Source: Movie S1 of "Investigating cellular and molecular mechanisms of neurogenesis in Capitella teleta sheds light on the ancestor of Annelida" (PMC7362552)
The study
The authors examine how the brain and ventral nerve cord form in the marine annelid worm Capitella teleta, using dye lineage tracing, labelling of dividing cells and gene expression.

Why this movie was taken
It is part of the lineage tracing used to define the edges of the trunk neuroectoderm, the ectoderm that gives rise to the ventral nerve cord. One cell, 2d112 (printed in the frames), was injected with the lipophilic dye DiI at the 64-128 cell stage. Earlier work showed that its descendants form most of the trunk ectoderm. DiI marks these descendants and is shown in white; unlabelled tissue is black. No genetic manipulation is described. The caption describes a stage 4 larva, 48 h post injection, imaged live every 1.5 h and played at 3 frames per second; the exact start and end times are unclear. Single view; orientation and scale are not given. Text printed in the frames is the authors' own annotation.

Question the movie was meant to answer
Where is the 2d112-derived tissue at each time, and does its position, shape or outline change?

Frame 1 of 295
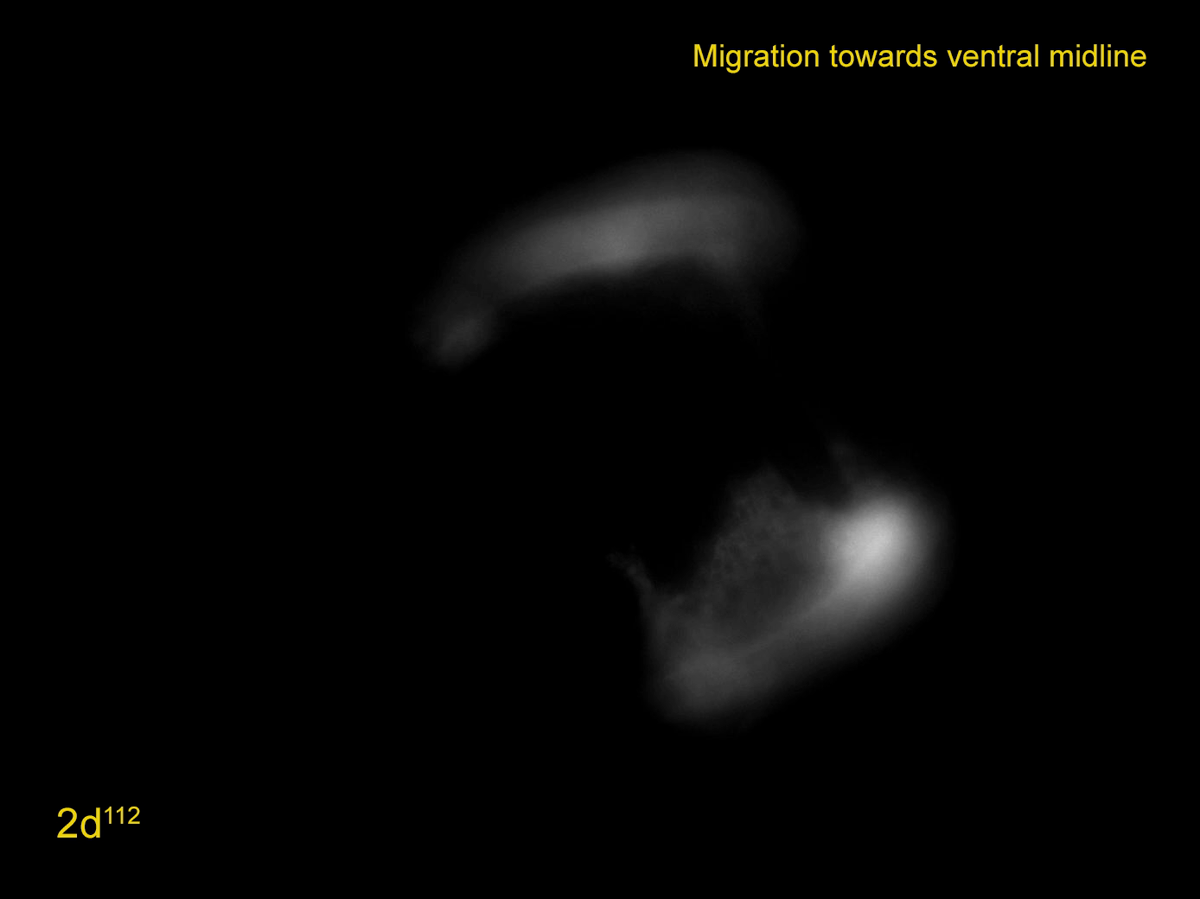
The 2d112 clone is a sheet of trunk ectoderm caught partway around the embryo, with its two sides still separated by unlabelled tissue. In earlier lineage work on Capitella, this single micromere descendant produced most of the trunk ectoderm, including the cells that form the ventral nerve cord. The sheet originates dorsally, and its left and right sides extend around the yolky interior toward the ventral midline, where neural tissue from both sides builds the cord. Cell division, rearrangement, spreading and active crawling could all contribute; the authors' title calls the movement migration. DiI sits in membranes and passes to daughter cells, so it outlines the clone without reporting whether cells are neural or dividing.

Here two labelled territories face each other across a broad dark gap, probably the left and right sides of the trunk in a roughly ventral view. The gap contains unlabelled cells, not empty space. One territory forms a smooth curved band, probably the sheet seen edge-on; the other includes a fainter, mottled expanse with a ragged free edge and thin extensions, possibly leading cells or their protrusions. Its brightest patch may reflect overlapping or thicker tissue, or more retained dye. The movie tests whether these edges advance and close the gap.

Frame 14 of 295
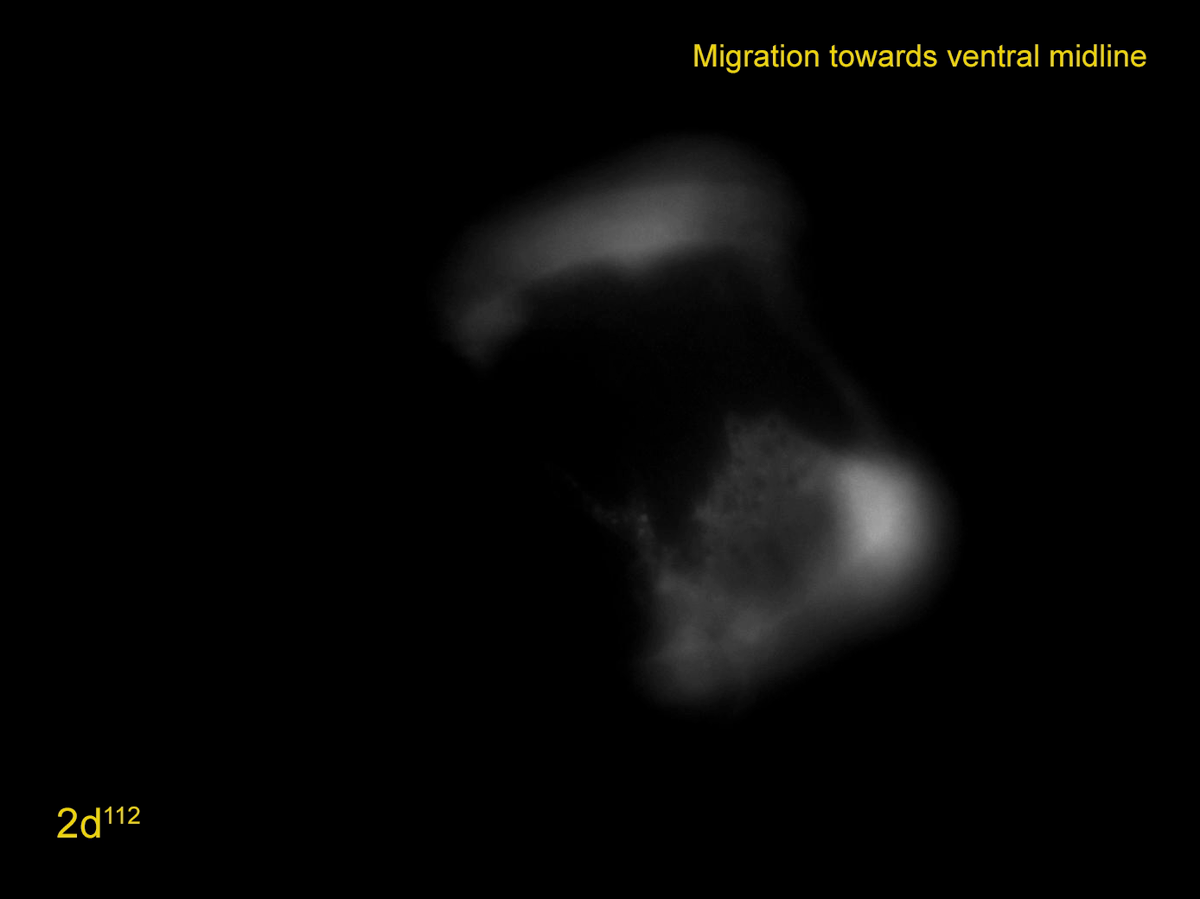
The trunk ectoderm on the mottled side is extending across the ventral gap, as expected if the clone is closing toward the midline. Its ragged free edge now lies closer to the opposite side, and the thin extension at its far corner reaches further into unlabelled territory, becoming fainter and beaded. The beads could be fine protrusions, small leading cells or shed dye-bearing membrane. The opposite side's inner edge advances little, so most of the visible narrowing comes from one side. The whole clone also shifts and probably turns slightly, which could bring more of the mottled sheet into view and exaggerate its advance.

A faint labelled strand now joins the two sides along one end of the gap, where only stubs were visible before. It is probably a rim of the same sheet curving around the body, brought into view by turning or focus, although new spreading there is possible. The broad central gap remains open, so the two sides have not met at the midline.

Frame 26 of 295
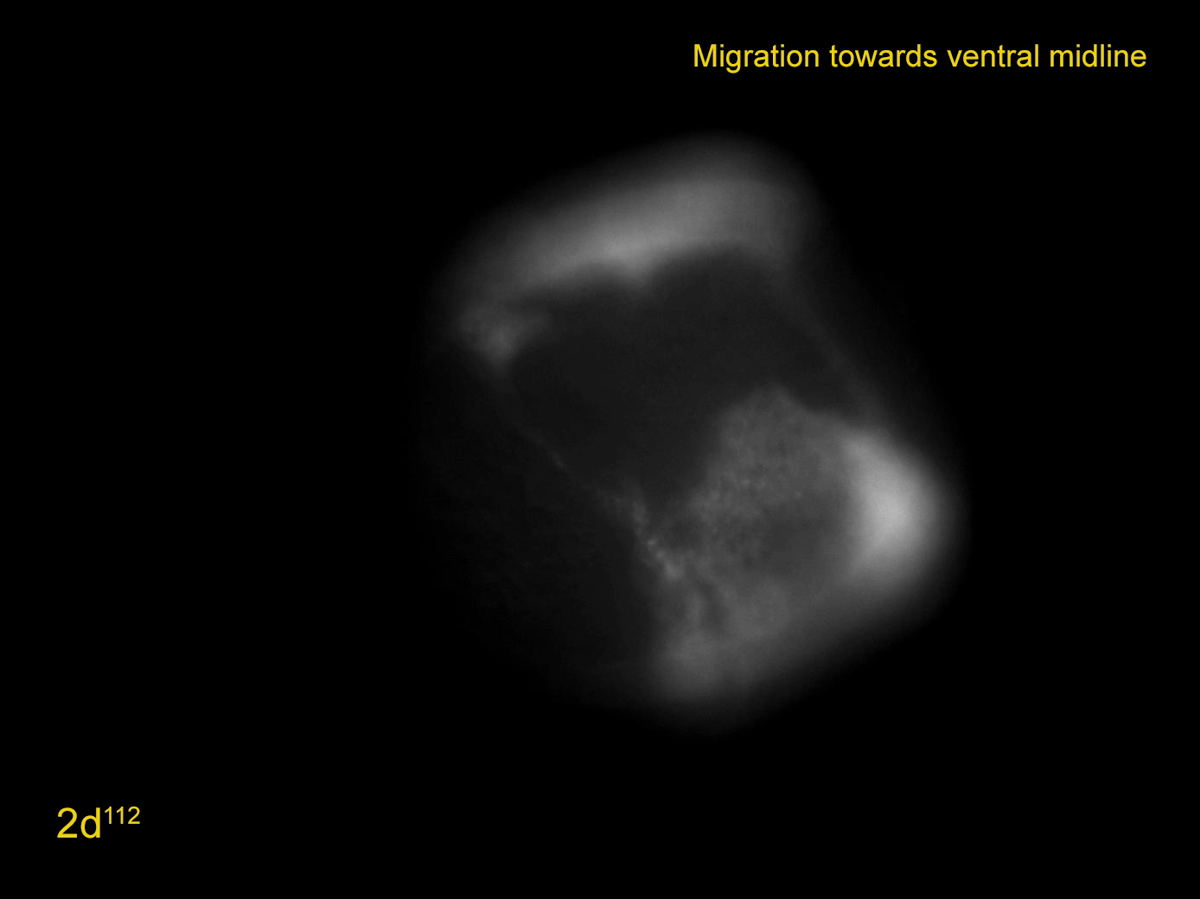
The trunk ectoderm on the mottled side keeps advancing over the ventral surface. Its blunt front lies closer to the opposite side, and labelled tissue has partly filled the cleft between the main sheet and its beaded edge, consistent with neighbouring cells spreading or rearranging as a coherent sheet. The opposite sheet's main inner edge still moves little, though a small lobe at one corner projects farther inward, so closure remains visibly asymmetric.

The beaded extension now runs as a thin, nearly continuous line to that opposite corner, making shed membrane less likely and a row of cells or thin processes along the clone's border more likely. The line separates the trunk territory from an unlabelled cap of embryo, probably the head. The signal brightens overall, so part of this link may have existed earlier but been too faint to see. Labelled tissue nearly encircles the gap, yet its centre remains open: the two sides connect at the ends without having met along the midline.

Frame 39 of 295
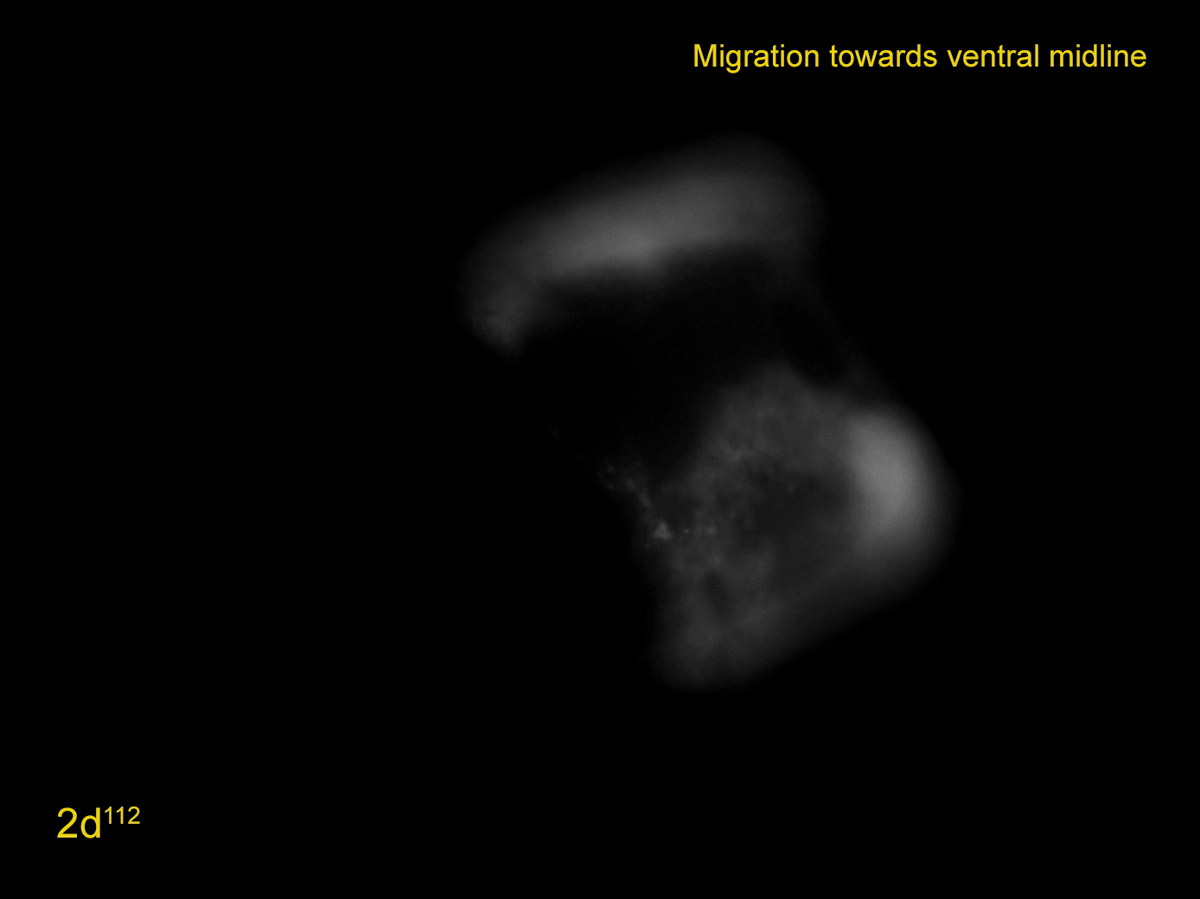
The trunk ectoderm still narrows the ventral gap, but less of this step looks like active spreading. The front of the mottled sheet moves toward the opposite side by about the same distance as its bright lateral patch and outer border, while the opposite band hardly shifts. The mottled side is therefore mostly carried inward as a unit, either because the embryo is narrowing from side to side or because it is turning slightly. A crawling edge alone would stretch the sheet away from its lateral base, and little such stretching is visible.

The beads along the probable head border move with the sheet, suggesting that they remain attached to it, and they regroup into a brighter cluster, possibly through cell rearrangement. The sheet's interior is patchier, which could reflect thinning, uneven dye inheritance or curvature out of focus. The thin link across the head border fades to an isolated speck as the whole signal dims, so this is not good evidence of retraction, and the earlier case for a continuous cell row is weaker. The midline remains open.

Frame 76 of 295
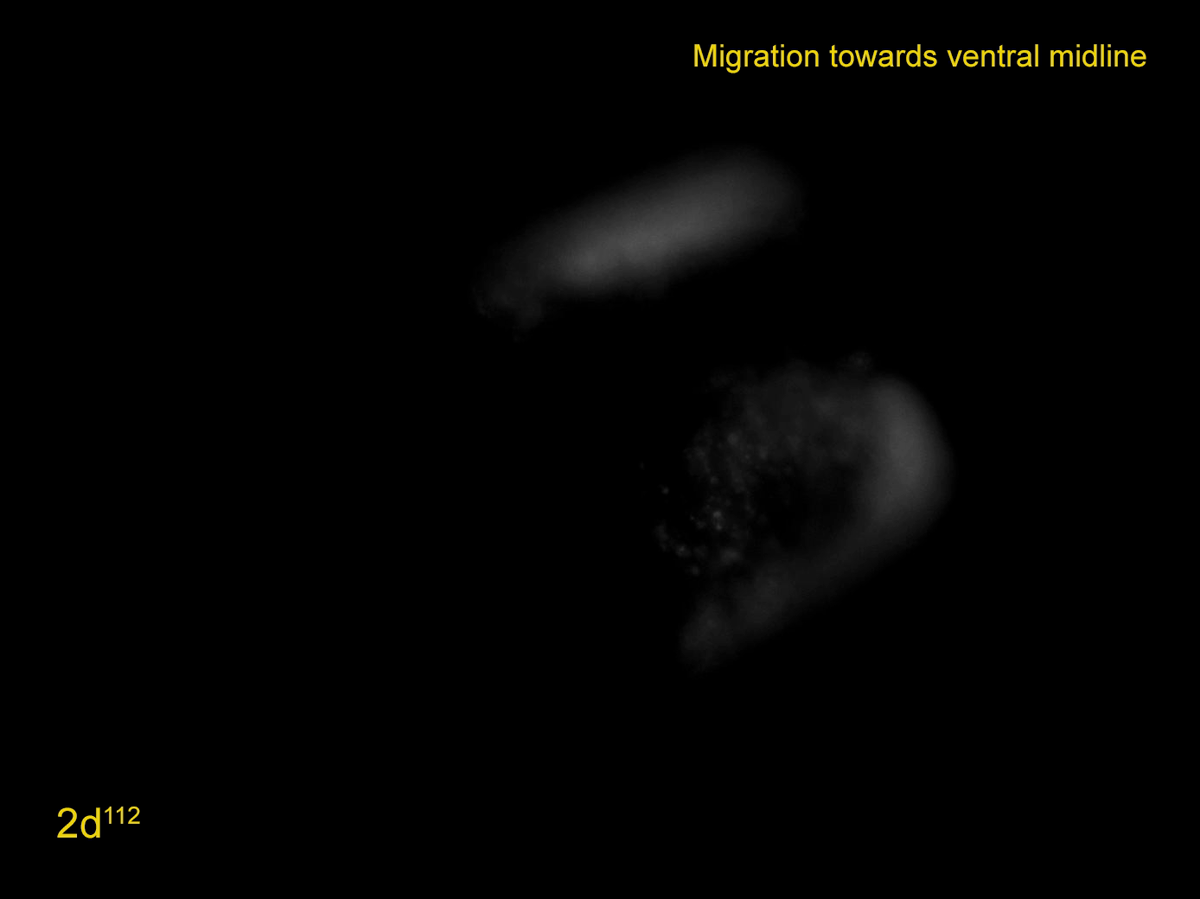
The trunk ectoderm stops making clear progress toward the ventral midline and instead reshapes, along its front and in its overall outline. The mottled sheet's leading edge stays at about the same distance from the opposite side, but the notch between its blunt tip and the bright lateral patch gradually fills. The front therefore becomes broader and more even, although the signal is dimming. Neighbouring labelled cells probably spread or rearrange into the notch, though slight turning could contribute. Meanwhile both outer borders draw inward, so the trunk becomes a few percent narrower from flank to flank; dimming trims the outline too, so the exact amount is uncertain.

The beads near the probable head border disperse from a tight cluster into many separate specks, and similar specks become clearer across the sheet. Some may be small cells, but DiI commonly accumulates in endocytic vesicles, so many could be internalised dye that stands out as the diffuse membrane signal fades. That weakens my earlier reading of the beads as a cell row or protrusions.

The rim linking the two sides at the opposite end fades too, mostly during the late overall dimming, so its disappearance does not show that the sheet broke or retreated. The midline remains open.

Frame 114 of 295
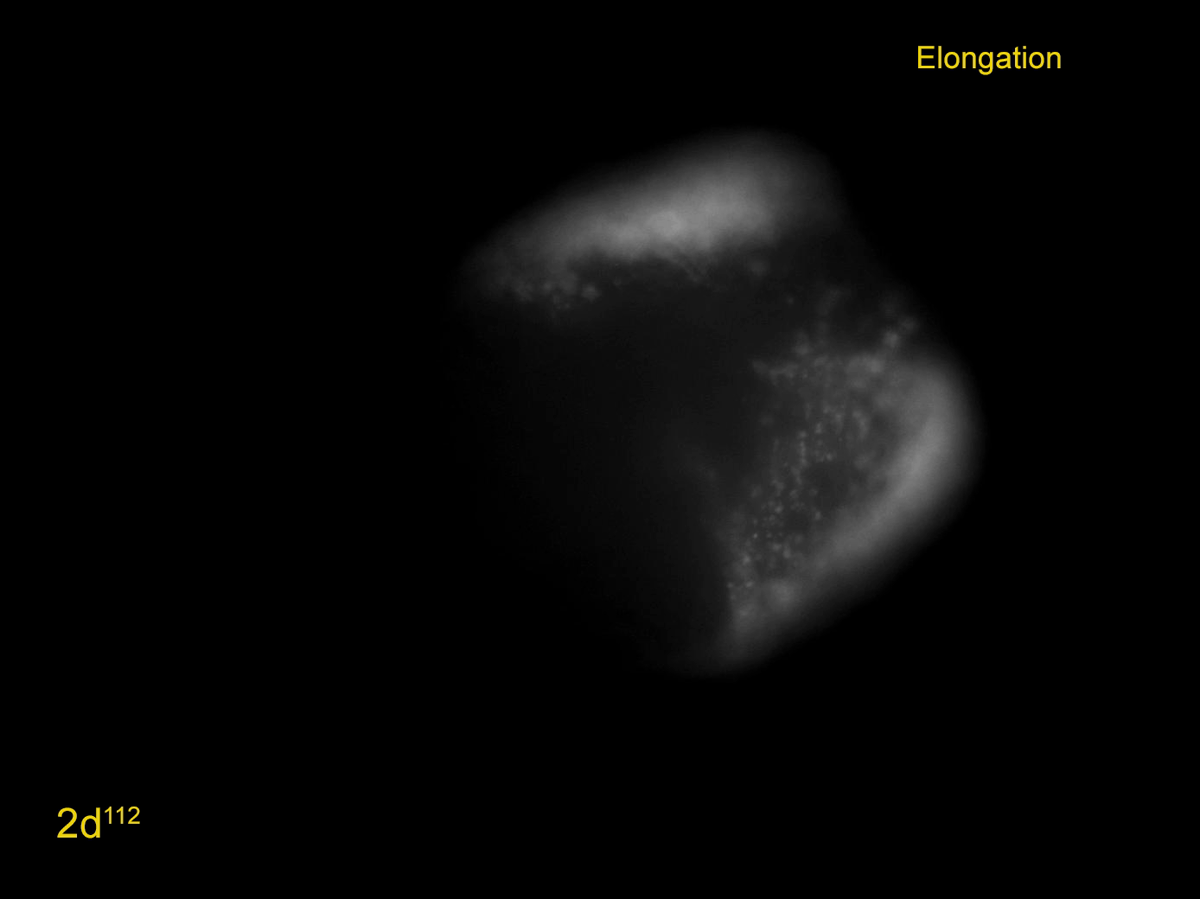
The trunk ectoderm is reorganising as the authors' annotation switches from midline migration to elongation, although any lengthening so far is slight. For most of the interval the clone keeps nearly the same outline; the clearest change comes at the end. The mottled sheet then forms a narrower strip with a straighter inner edge, and many of its specks line up roughly along the strip. Cells may be intercalating or stretching along the future body axis, but turning or refocusing between one timepoint and the next could also explain so abrupt a change, and the clone's outer flanks end slightly farther apart, not closer.

The inner edge beside the probable head border now lies farther from the opposite side, so the midline remains open there. At the other end, specks extend toward the opposite band. The faint outer rim between the two sides reappears, but only as the whole signal more than doubles, so it was probably there all along and too dim to show.

The signal dims and then recovers, so the earlier fading was probably not permanent dye loss. That weakens my suggestion that specks emerged as membrane dye faded, but they could still be vesicles or small cells.

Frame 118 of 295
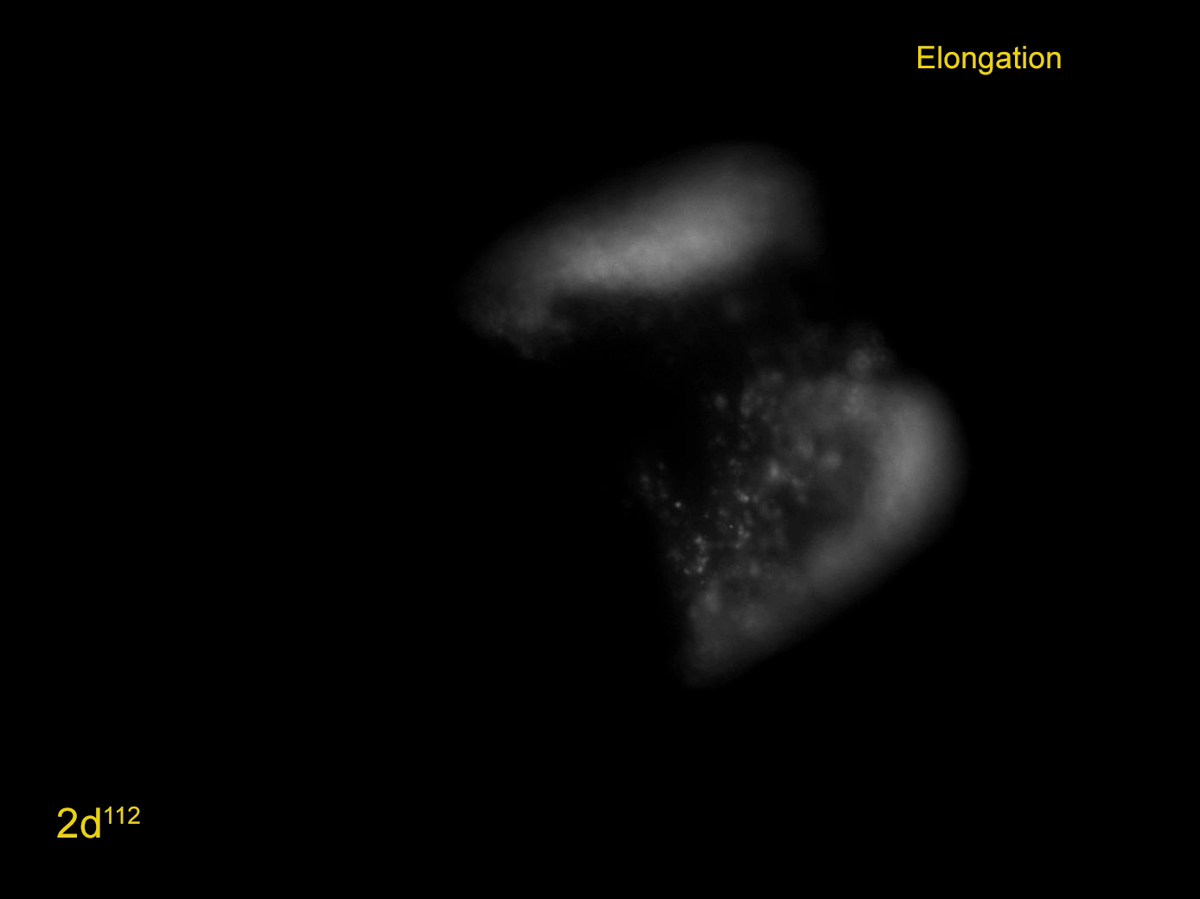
The two sides of the trunk ectoderm come closer together across the ventral gap, without visibly lengthening despite the elongation label. The opposite band shifts inward, its inner edge more than its outer one, so it looks broader. The mottled sheet also gains ground: its specks now reach well into the previously dark centre, while its outer border barely moves. This fits labelled cells spreading toward the midline, but a slight roll or change of focus probably contributes. A faint haze already lay near where the foremost specks now appear sharp, so some of that tissue was probably there before.

The specks no longer form the rows seen earlier but lie scattered among larger, rounder patches. That weakens my suggestion of cells aligning or intercalating along the body axis. The faint outer rim between the two sides fades, leaving an indentation, but the haze across the whole gap falls with it. The general dimming therefore accounts for it, and nothing shows that tissue broke. The midline remains open.

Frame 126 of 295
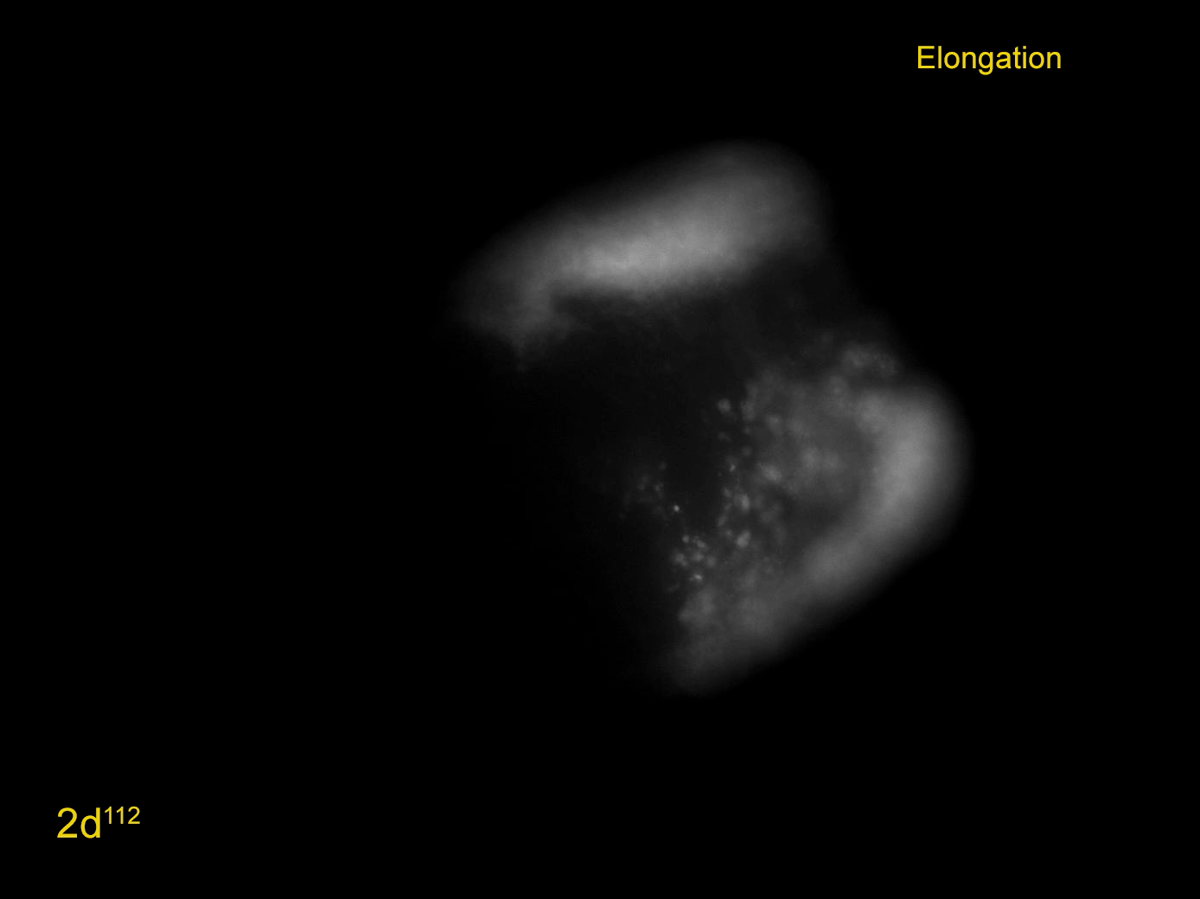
The trunk ectoderm largely holds its position over this interval. Neither side gains clear ground toward the ventral midline: the opposite band's inner edge barely moves, and the foremost specks stay about where they were. The mottled sheet's tip beside the probable head border reaches slightly farther out, which would fit the start of elongation. The tissue is also hazier and brighter there, however, so the gain is too small to show that cells are stretching or intercalating.

Within the sheet, the specks near its front sort into two groups with a darker cleft between them, and many look fewer and rounder. Cells or dye-filled vesicles may be moving locally, but a small focus change could give the same look.

The faint outer rim between the two sides returns together with weak haze across the gap, as the whole signal brightens. The tissue there therefore stayed intact while it was too dim to see.

